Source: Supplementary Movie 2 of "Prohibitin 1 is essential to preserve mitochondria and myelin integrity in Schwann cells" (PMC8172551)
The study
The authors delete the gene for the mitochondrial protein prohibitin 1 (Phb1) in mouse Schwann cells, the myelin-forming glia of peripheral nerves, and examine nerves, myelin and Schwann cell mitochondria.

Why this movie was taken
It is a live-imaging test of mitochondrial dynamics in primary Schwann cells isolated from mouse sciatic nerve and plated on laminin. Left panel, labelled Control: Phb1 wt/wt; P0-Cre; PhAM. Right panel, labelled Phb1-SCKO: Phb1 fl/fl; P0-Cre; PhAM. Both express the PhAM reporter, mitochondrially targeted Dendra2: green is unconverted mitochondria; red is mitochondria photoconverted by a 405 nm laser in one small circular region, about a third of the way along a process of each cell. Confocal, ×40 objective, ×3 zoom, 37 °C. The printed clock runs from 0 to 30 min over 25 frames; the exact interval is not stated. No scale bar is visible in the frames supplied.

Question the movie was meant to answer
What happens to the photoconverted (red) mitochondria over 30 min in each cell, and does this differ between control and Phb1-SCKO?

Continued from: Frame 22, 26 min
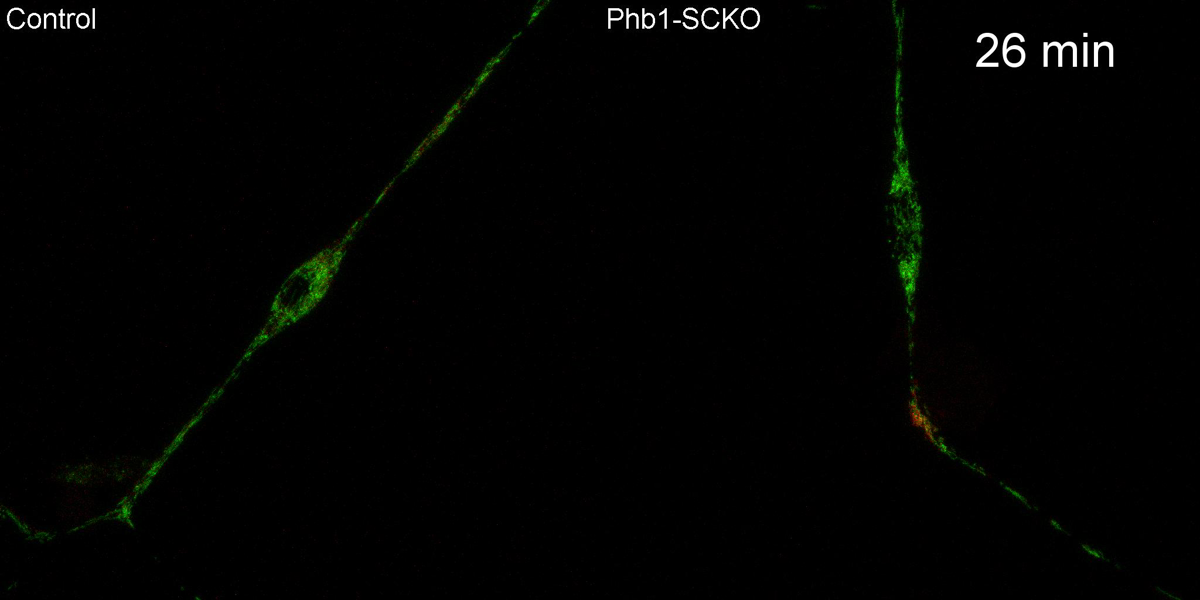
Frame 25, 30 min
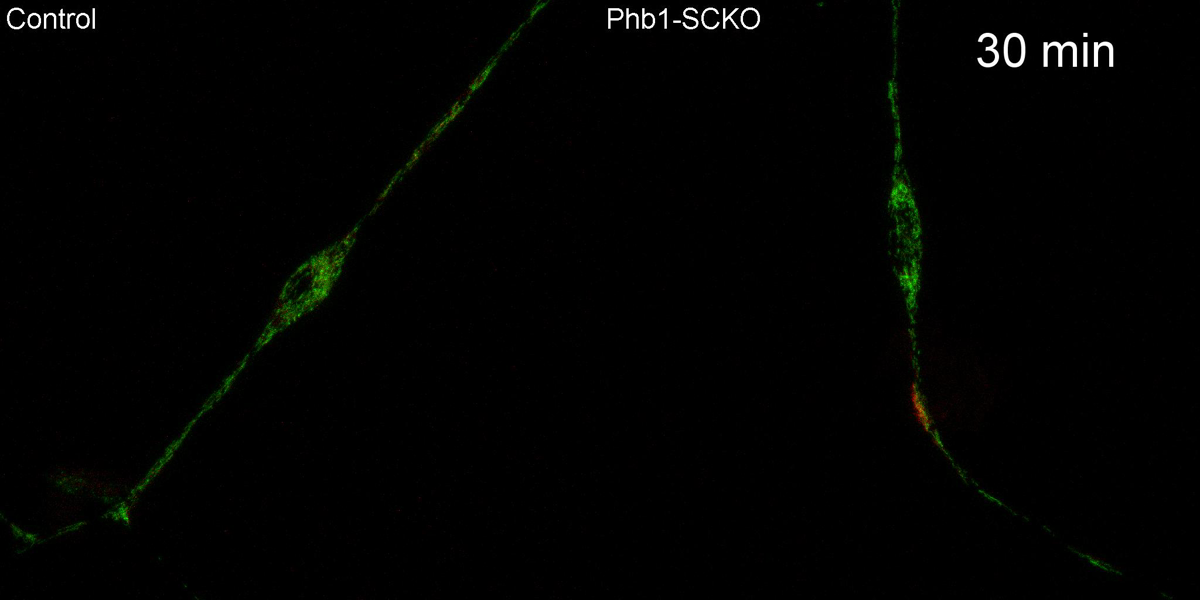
The control Schwann cell ends with its converted mitochondria spread thinly along the marked process, in dim pieces and mixed-signal strands interleaved with unconverted threads from the old patch to the near neck. The neck briefly thins at 28 min and refills by 30 min, so organelles are still moving. Faint converted signal around the nucleus, including on the trailing side of the body, is no stronger than the background present at 0 min, so passage around the nucleus is not shown.

In the knockout, the bend relaxes into a smooth curve and the converted pool straightens with it, staying bright and local. It lies mostly along one edge of the process with unconverted signal alongside, suggesting limited mixing. Mitochondria beyond it rearrange into a sparse row, so motility is not abolished.

Over 30 min, the control pool lengthens about two and a half times and loses most of its converted signal, while the knockout pool keeps its length and all but about 15% of its signal. The control loses more than spreading or mixing along the process alone should remove, so departure from the focal plane or field, or pieces too dim to detect, probably adds to dispersal and dilution. Impaired fusion, weaker transport or both could retain the knockout pool, but one cell per genotype with different body movement cannot separate these.

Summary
Schwann cells distribute mitochondria along long processes by motor transport, while fusion and fission remodel them. Photoconverted matrix Dendra2 tracks organelle movement and, if organelles fuse, matrix exchange. At 0 min each cell holds one converted pool beside its body. The control pool breaks in two by 2 min and forms a broken row by 5 min. It shifts toward the body until 11 min, together with the unconverted mitochondria beyond it, so the process contents move largely in bulk. The control nucleus, after creeping toward a branch point and pausing at 8 to 11 min, leaps more than half a body length by 13 min behind a mitochondrial swelling, and slides back mainly between 15 and 18 min, when the marked process carries its contents outward again. While the body is nearly still, from 22 to 26 min, converted pieces keep spreading, probably by transport. By 30 min they form dim, partly mixed strands interleaved with unconverted threads. The knockout pool stays near its bend, reshaping from knot (5 min) to fork (8–13 min), strand (16 min) and wedge (18–22 min), with only faint extensions toward the body. Unconverted mitochondria beyond it keep rearranging, so motility persists without PHB1.

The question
The movie answers this partly. Between 0 and 30 min the control's converted pool lengthens about 2.5-fold along the process and keeps only about 40% of its signal above background; 8, 22 and 30 min show this best. The knockout pool keeps its length and about 85% of its signal at the bend. The difference in dispersal is visible, but its cause is not: impaired fusion, weaker transport or both could retain the pool. Fusion is not demonstrated. Mixed signal was present at 0 min and can reflect crowding, unconverted fluorescence fades by about a third in both cells, which makes everything look more mixed, and a lag between the two channels separates the forms falsely whenever the control cell moves. No arrival of converted mitochondria around the control nucleus is shown. The control body also moves more, and one cell per genotype cannot establish a general effect; in the paper's second pair of cells (Supplementary Movie 3) the knockout pool again stays bright, but it does lengthen.

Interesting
First, mitochondria throughout the marked process pack toward the control body while the nucleus pauses (8–11 min), then the nucleus leaps toward a mitochondrial cluster at the branch (13 min) and retreats. Withdrawal of a trailing process before the body moves would explain this, and cultured Schwann cells move their body by myosin II-dependent pull (PMC3522601); collective motor transport is the alternative. The movement is clear, its cause uncertain. Imaging actin and microtubules while inhibiting myosin II or dynein would test it.

Second, the knockout pool stays at a bend and changes shape as the process kinks and straightens. Bend geometry or local anchoring might hold it, yet the knockout pool in Supplementary Movie 3 sits on a nearly straight stretch and also stays bright while lengthening, so a sharp bend is not required for retention but may limit spread. I am confident of the retention here, not the reason. Converting straight and bent segments in both genotypes, with adhesion and microtubule markers, would separate these.

Third, mitochondria of a probable neighbouring cell enter the field at 16 to 17 min, after the control nucleus has begun to retreat, and reach the process only at 23 min, when the retreat has ended. Contact is therefore an unlikely trigger, although unlabelled membrane could have touched earlier. Membrane labels and comparison of contacted with isolated cells would test this.

